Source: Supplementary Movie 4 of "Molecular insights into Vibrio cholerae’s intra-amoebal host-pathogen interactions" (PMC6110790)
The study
The authors infect the aquatic amoeba Acanthamoeba castellanii with wild-type or mutant V. cholerae. They image the infection to test which bacterial genes matter while the bacteria live in the amoeba's contractile vacuole (its osmoregulatory organelle) and afterwards.

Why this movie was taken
It is one of three matched movies of bacteria inside the vacuole: wild type, ΔflaA (no major flagellin gene) and, here, ΔpomB (no gene for the flagellar motor protein PomB). Bacteria carry GFP (green); the amoeba is unlabelled. Live confocal imaging, with short frame intervals and/or reduced scanning speed. Top left: green channel; top right: transmitted light; bottom left: merge; bottom right: empty. The colonized contractile vacuole is the round compartment containing green bacteria; green bacteria are also present outside the amoeba. Printed clock 0.0 to 18.8 s, 10 frames, about 2.1 s apart. Scale bar 5 µm. The time after infection is not stated for this movie.

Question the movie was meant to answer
How do ΔpomB bacteria behave inside the contractile vacuole over several seconds?

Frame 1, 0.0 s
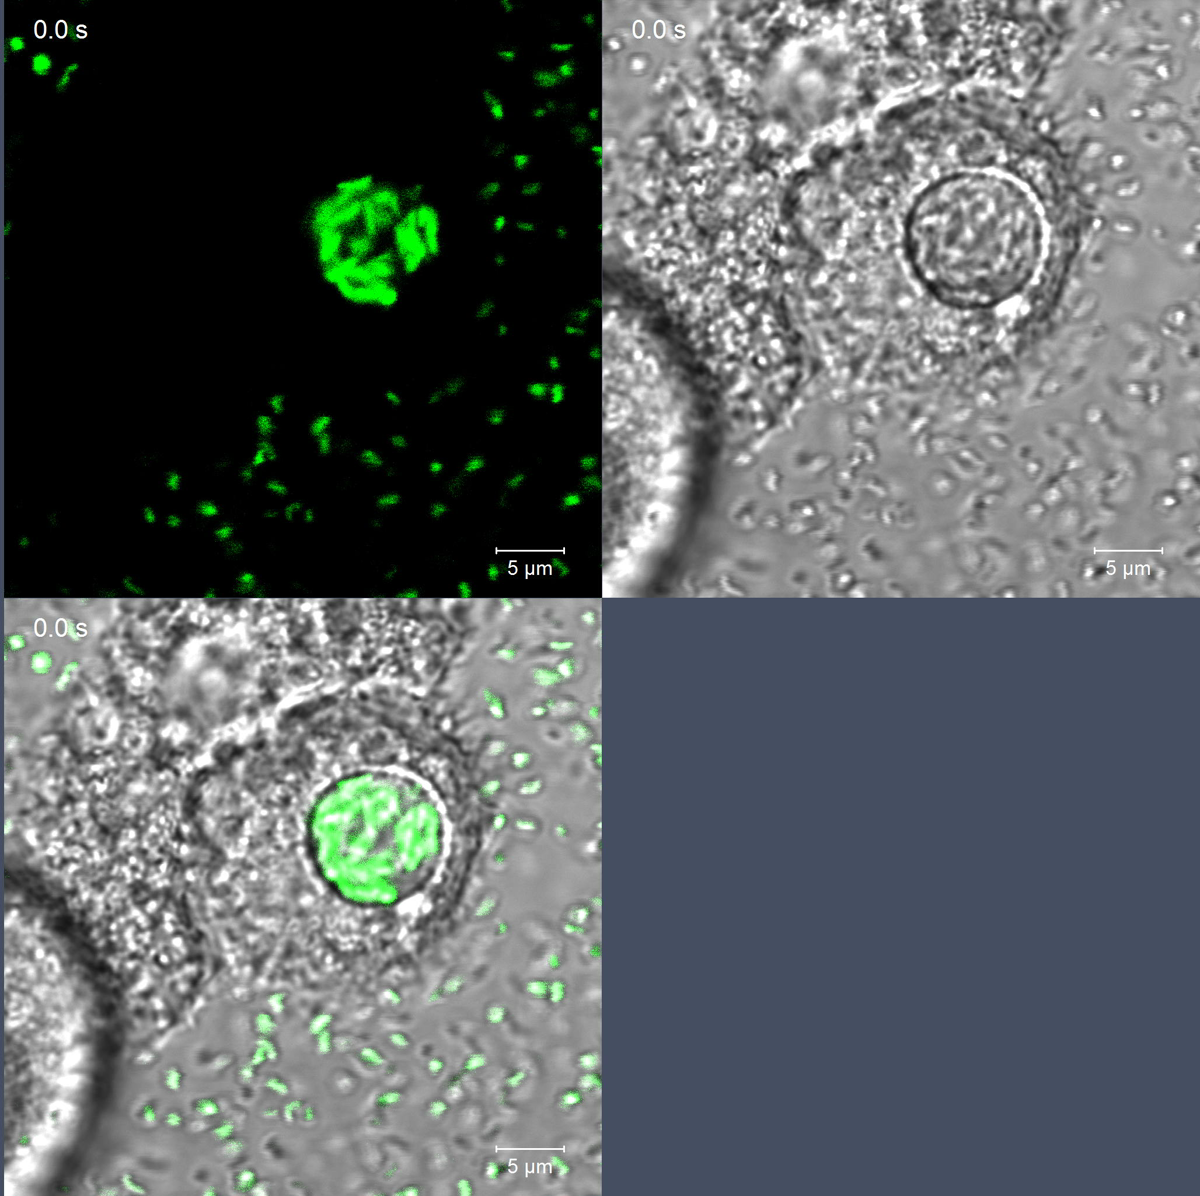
An *Acanthamoeba* trophozoite carries *V. cholerae* inside its contractile vacuole, the organelle that normally collects excess water from the cytosol and expels it by fusing with the plasma membrane. *V. cholerae* normally swims with one polar, sheathed flagellum turned by a sodium-driven motor. PomB is part of that motor's stator, so from work on this motor ΔpomB cells should still build a flagellum but be unable to rotate it. Comparison with ΔflaA, which lacks the major flagellin, can therefore help separate loss of rotation from loss of a normal filament.

Here the vacuole is distended to about 10 µm across, with a smooth, round boundary that suggests an intact, fluid-filled compartment. GFP-bearing rods crowd its lumen, some lying side by side near the membrane, with dark gaps between groups. Such a dense population probably reflects growth inside the organelle, though one frame cannot show replication. The surrounding granular cytoplasm shows no obvious GFP bacteria in this optical section, so the colonization appears confined to the vacuole. Scattered bacteria outside look dimmer, perhaps because of focus or differing GFP content. Many vacuolar rods are individually resolved, which fits slow movement, but the following frames must show whether they hold position, drift passively or rearrange.

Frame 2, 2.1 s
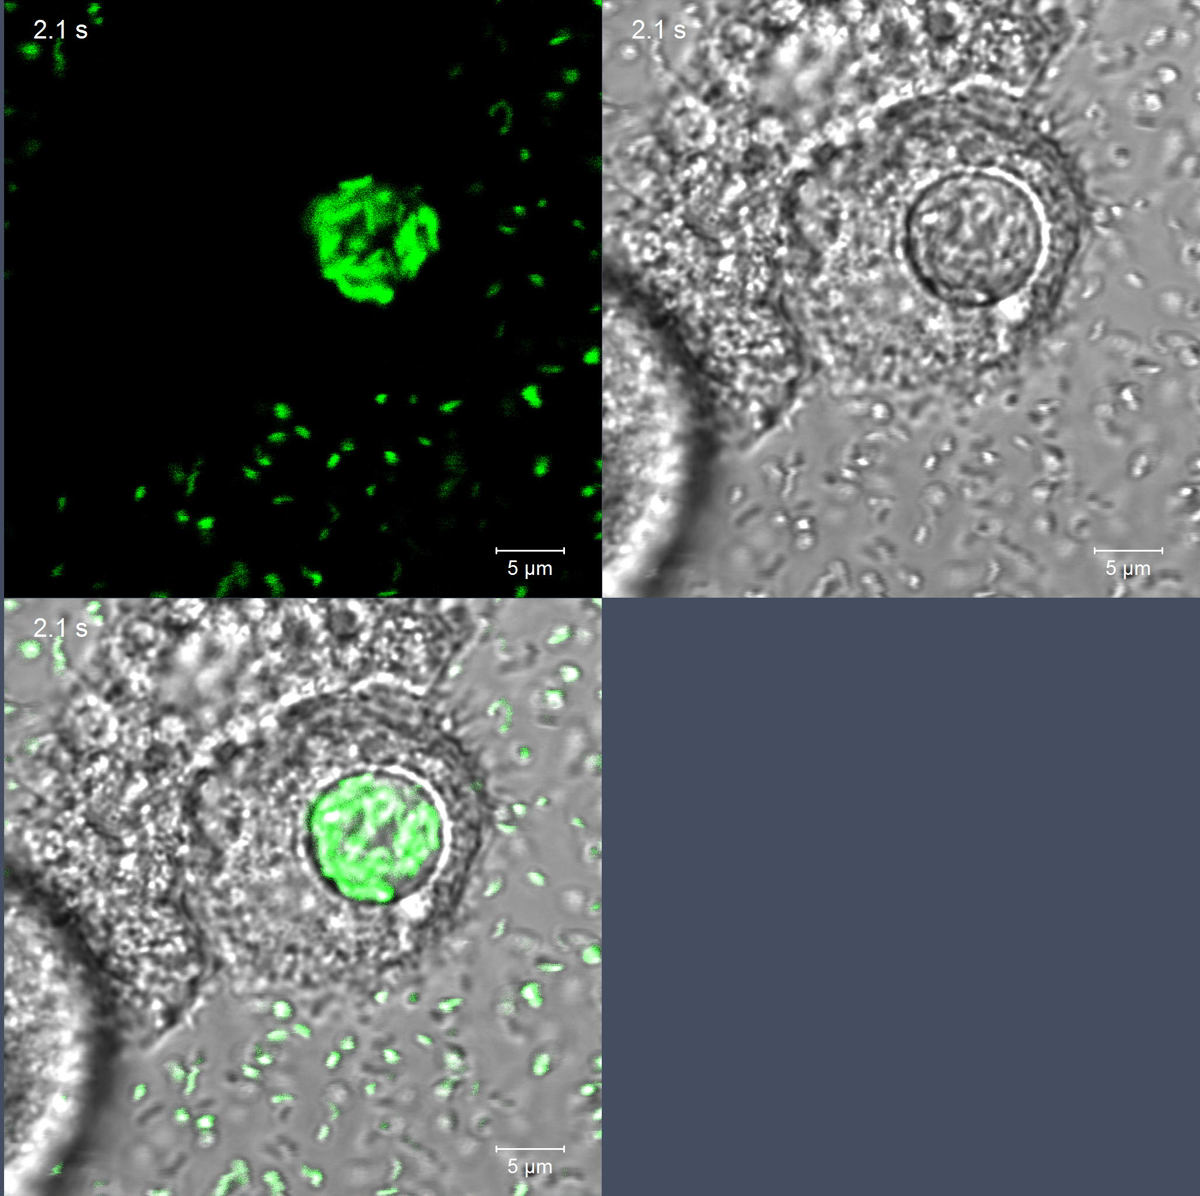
The vacuolar ΔpomB bacteria largely hold their places over 2.1 s. The cluster away from the amoeba's outer edge and the band of rods beneath stay almost unchanged. Slight shifts, well under a cell length, are confined to a few central rods and to the group facing the outer edge, whose inner rods slide about half a micrometre while its dark slit shortens to a small hole. This near-stillness is what a non-rotating flagellum predicts, although crowding could also restrain them, so the wild-type movie is the comparison that matters.

Outside the amoeba, the bacteria are rearranged, and most cannot be matched between the two frames. This need not mean swimming: a rod this small should diffuse roughly a micrometre or two in 2 s, tumbling and leaving the optical section, and fluid flow could add to this. The contrast suggests that the vacuolar cells are held by packing, contact with neighbours or a viscous lumen, as well as lacking propulsion.

The vacuole stays round and close to 10 µm wide, so it neither discharges nor visibly swells. The amoeba's margin, meanwhile, shifts slightly, probably through ongoing cortical activity.

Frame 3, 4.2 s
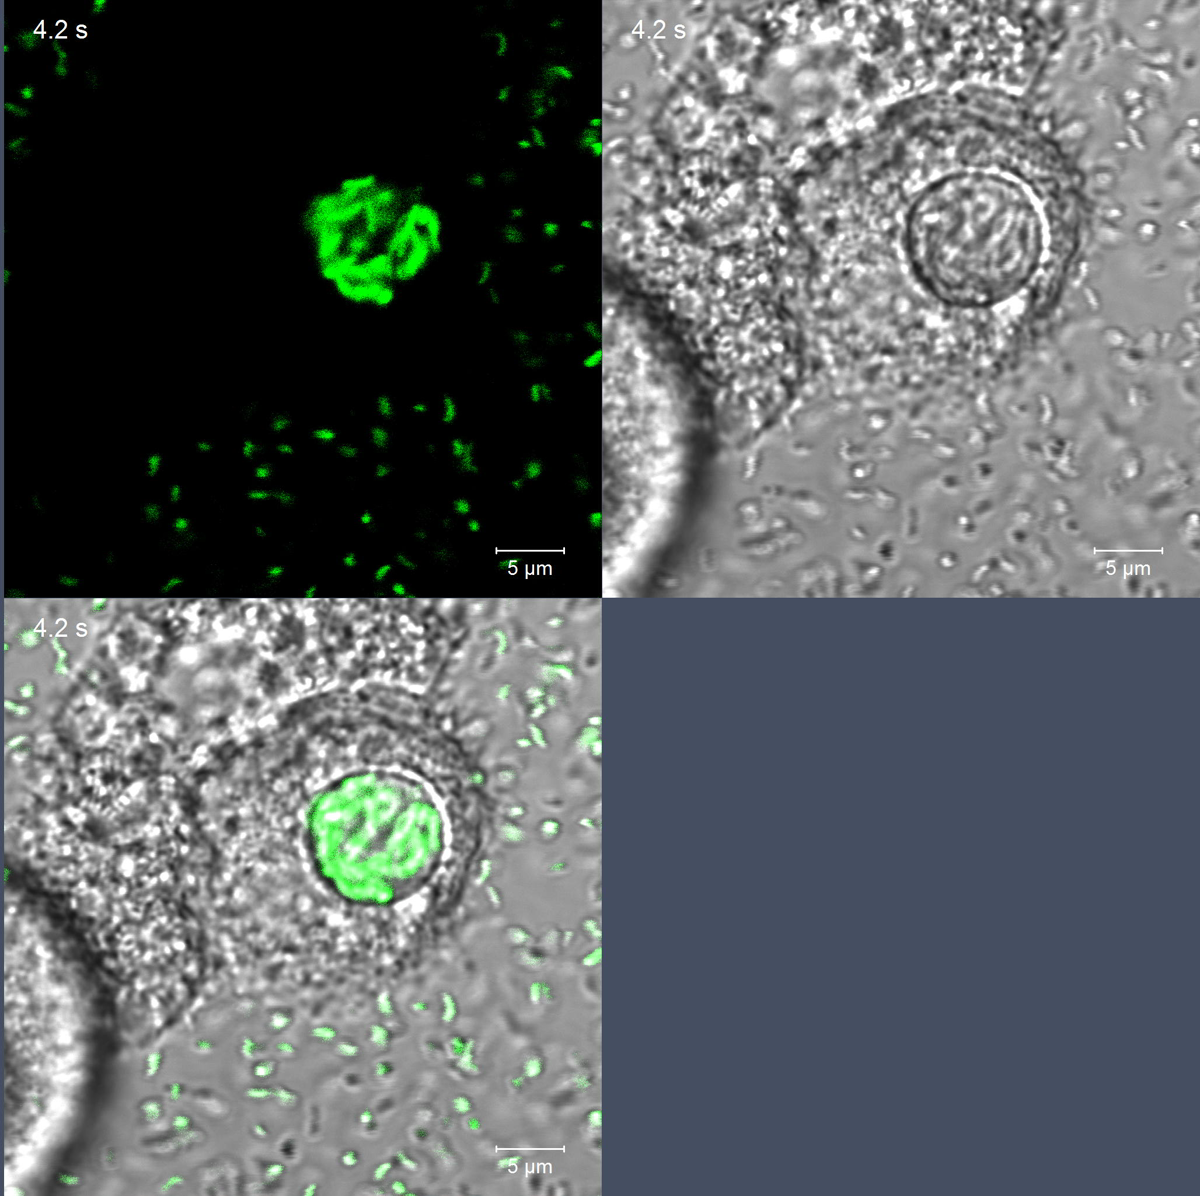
The vacuolar ΔpomB bacteria again mostly hold formation, so the near-immobility of the majority now spans two intervals. The group facing the amoeba's outer edge is looser: its inner rods, a solid patch before, spread apart around a second small dark hollow without leaving their place. The cluster at the opposite margin and the band beneath barely change, and the dark channel between the loose group and the central rods keeps about the same area. Small local displacements like these fit thermal jostling, or gentle stirring of the lumen by the host, rather than propulsion.

Rods next to the GFP-poor sector near the membrane do not move into it. If that sector is open fluid, packing alone cannot explain their stillness, and adhesion or a viscous matrix becomes more plausible; it may, however, hold dim or out-of-focus bacteria.

Granules in the adjoining amoebal cytoplasm have rearranged, probably through actomyosin-driven streaming, so the host is still active. The vacuole neither swells nor empties measurably, and the bacteria outside again change position and orientation.

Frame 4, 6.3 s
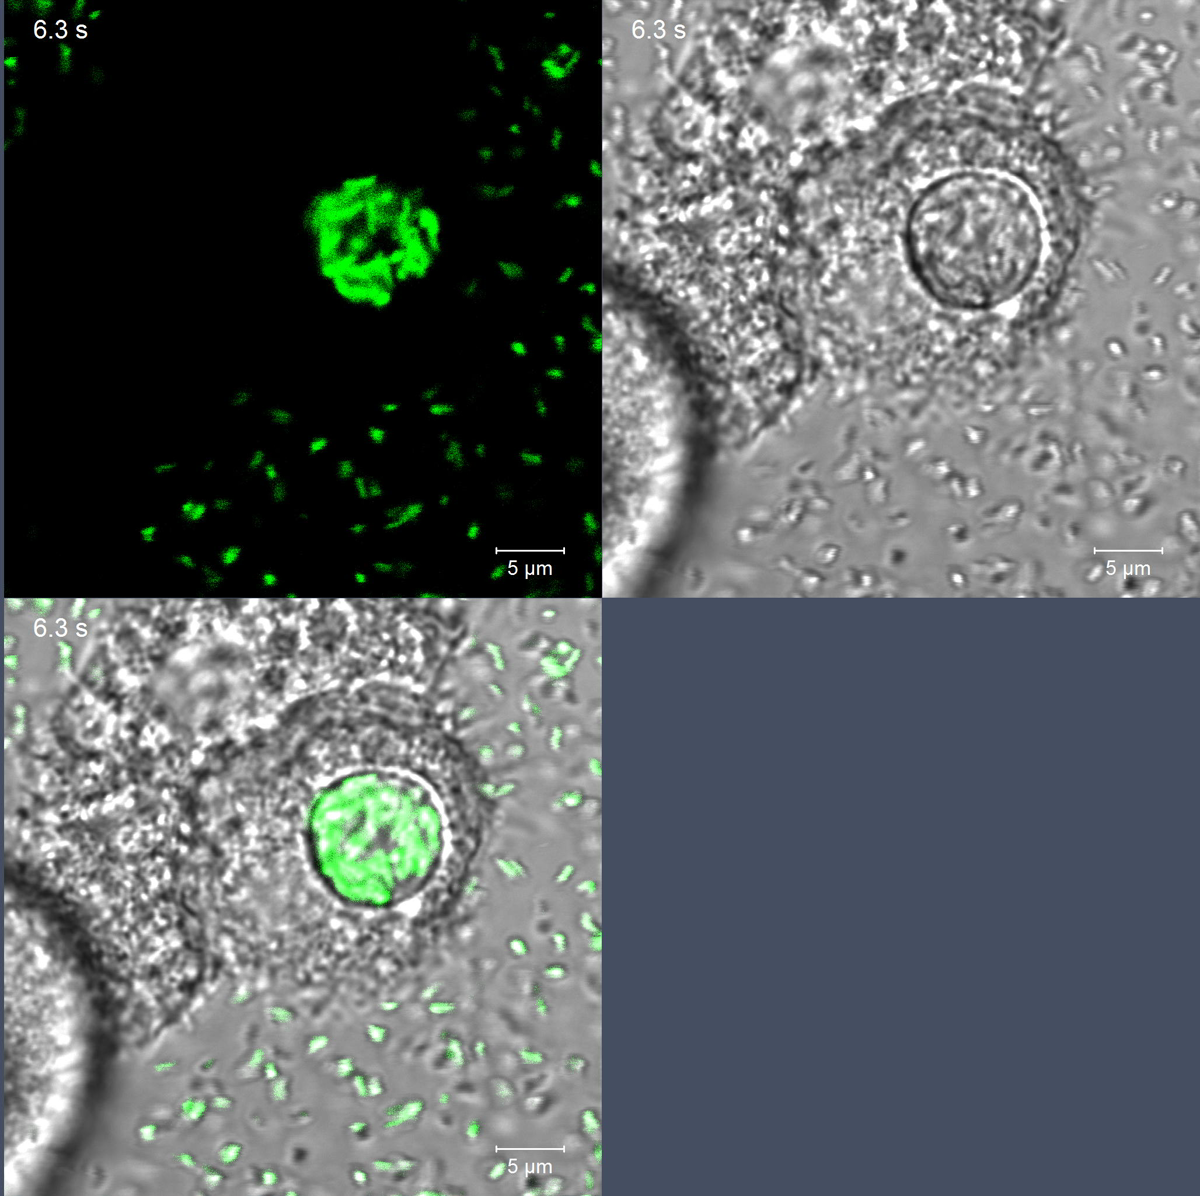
The ΔpomB bacteria make their largest local rearrangement so far, on the vacuole side facing the amoeba's outer edge. The group there loses its closed outline: its outer rod still lies near the membrane, while the others appear reoriented or shifted by about a cell length or less, and the slit between them opens at its lower end. Rod signal now bridges from this group to the band beneath, closing the lower end of the dark channel that separated the group from the central rods and leaving the rest of it as a GFP-poor space near the middle.

The opposite cluster and the band beneath keep their arrangement, so this is not rotation of the whole vacuole or a change of focus across it. Passive tumbling of loosely packed rods, perhaps helped by local fluid movement, can explain such small steps without a working flagellar motor, although some rods may simply have tilted into or out of the section.

Adhesion or a viscous lumen therefore does not hold all the rods equally; restraint seems to vary locally, probably with packing. The vacuole itself neither swells nor empties.

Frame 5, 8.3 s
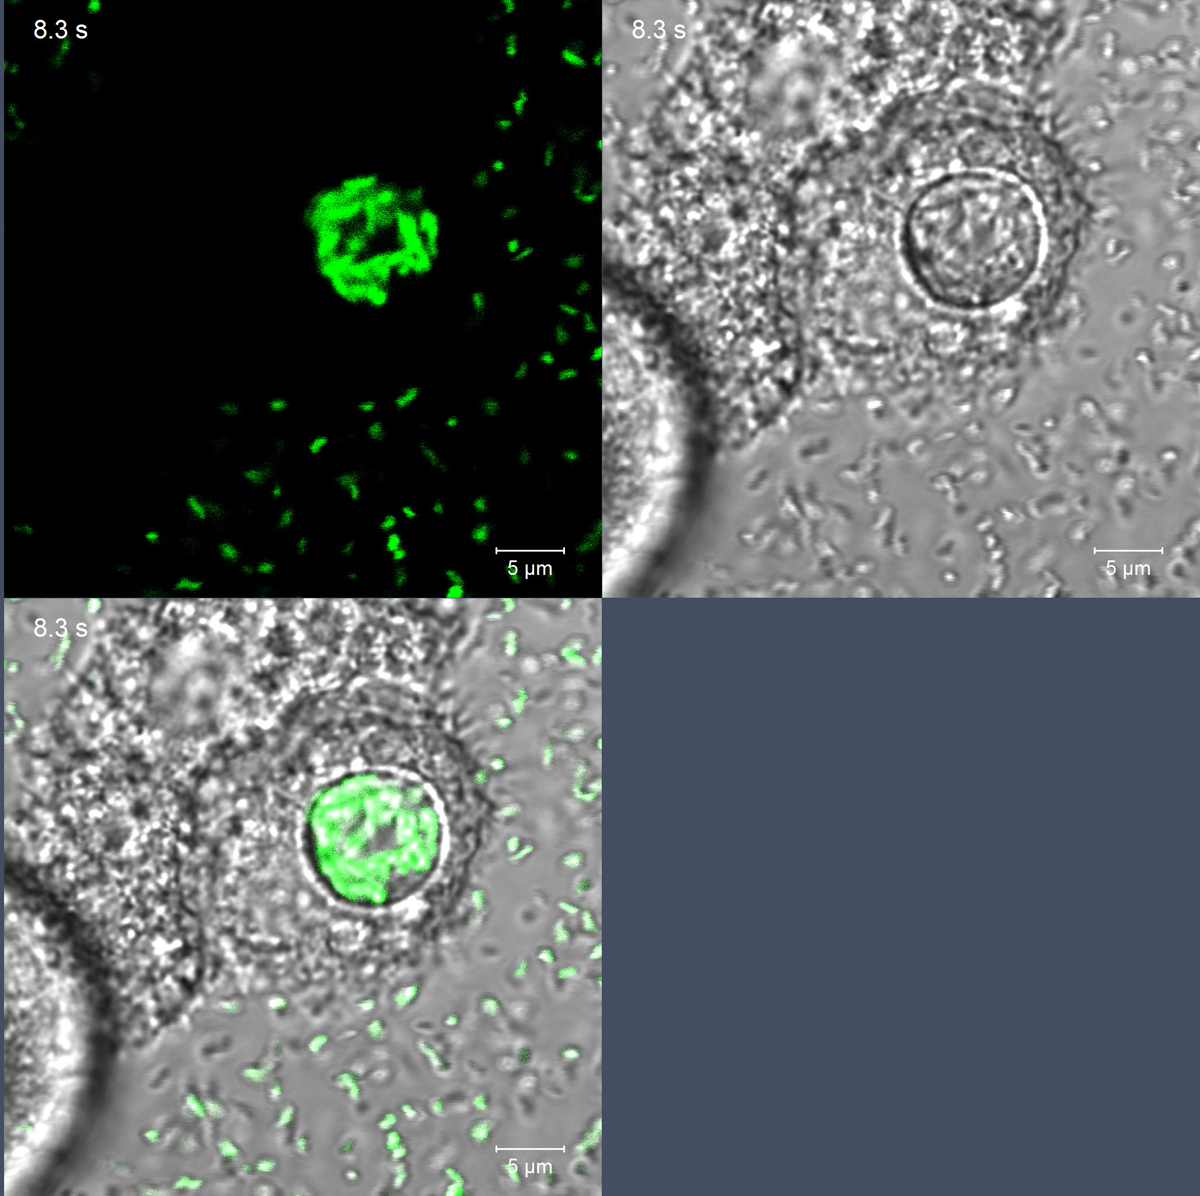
The ΔpomB bacteria keep the local arrangement they reached at 6.3 s, and the GFP-poor space near the middle persists and widens somewhat, toward the side facing the amoeba's outer edge. Rods bordering it shift by less than a cell length, while the long rod by the membrane, the band beneath and the opposite cluster stay recognizable. The earlier rearrangement has therefore not become continuous circulation or swimming. Thermal jostling of loosely packed rods could open such a space, although rods tilting out of the section could do the same.

Outside the amoeba, a few bacteria near its lower margin appear to have stayed within about a micrometre, although most still cannot be matched. If these matches are right, they fit passive diffusion and argue against strong flow there.

The vacuole stays round and neither swells nor empties. A small rounded vesicle is now clearer in the cytoplasm beside it, probably carried into focus by host streaming; nothing shows that it fuses with the vacuole.

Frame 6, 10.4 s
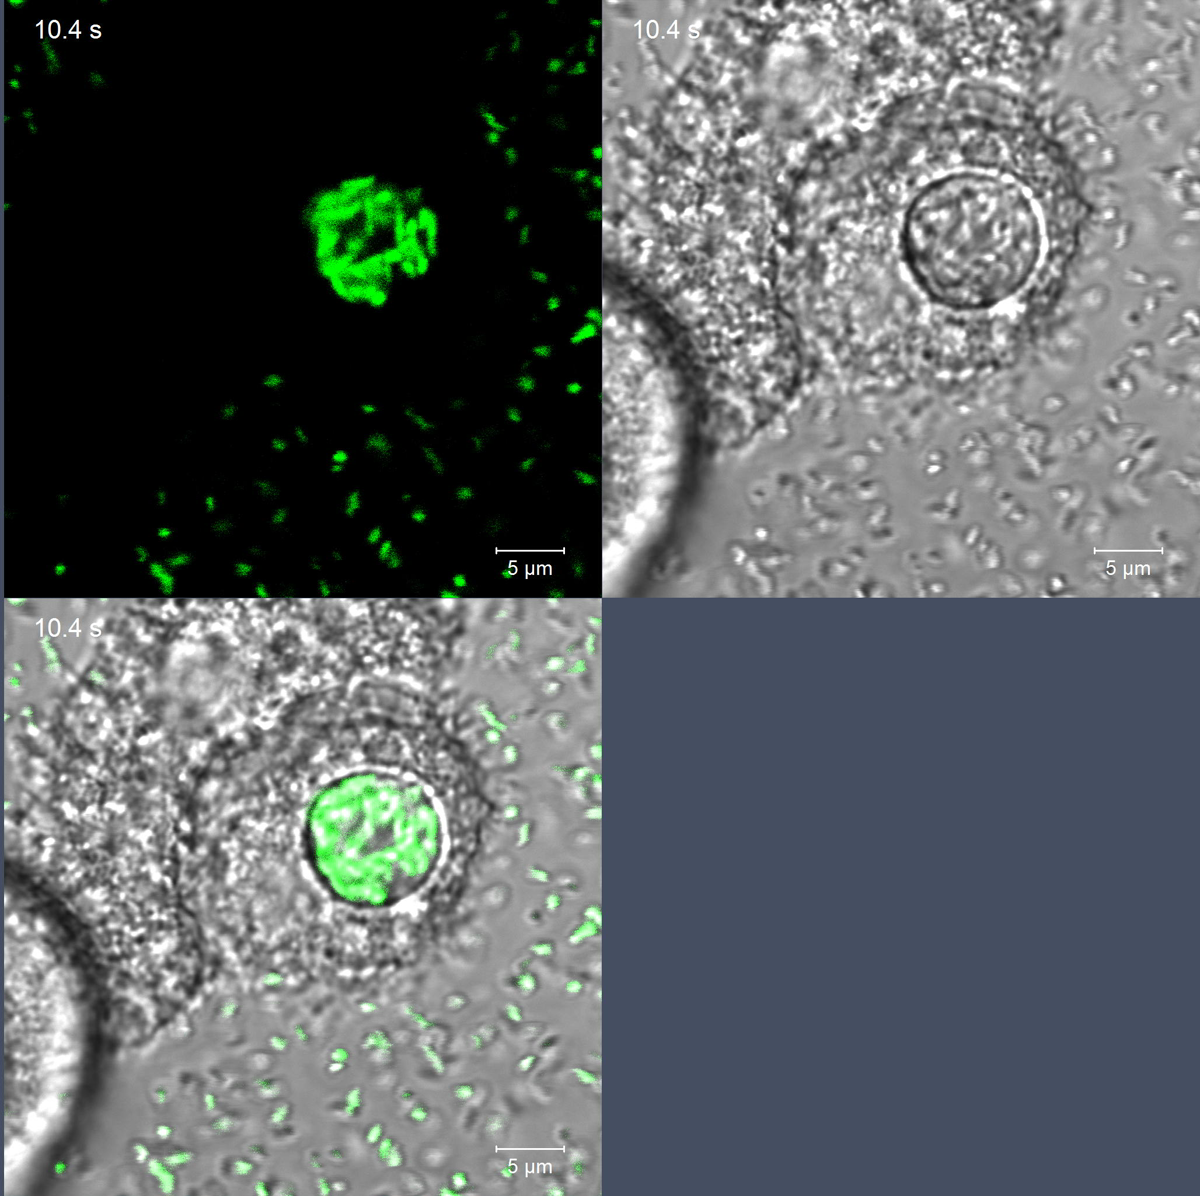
The ΔpomB bacteria on the vacuole side facing the amoeba's outer edge shift again by less than a cell length. The dark slit between the rod along the membrane and its inner neighbours lengthens and opens more clearly at its lower end, while the single long inner rod signal of 8.3 s is replaced by two narrower rods side by side. The bridge of rod signal to the band beneath persists. Loosely held rods that rock or tilt in and out of the section, without being propelled anywhere, would look like this. The opposite cluster and the band beneath also persist, and the GFP-poor middle remains although it narrows a little as an inner rod comes to border it, so most of the population has kept its neighbours for about 10 s.

Outside, most bacteria have again changed position, although a faint elongated rod below the amoeba appears to stay nearly in place, more consistent with diffusion than with a shared current.

The vacuole stays the same size. The small vesicle beside it is no longer distinct, probably because cytoplasmic streaming moved it out of focus; the unchanged vacuole gives no sign of fusion.

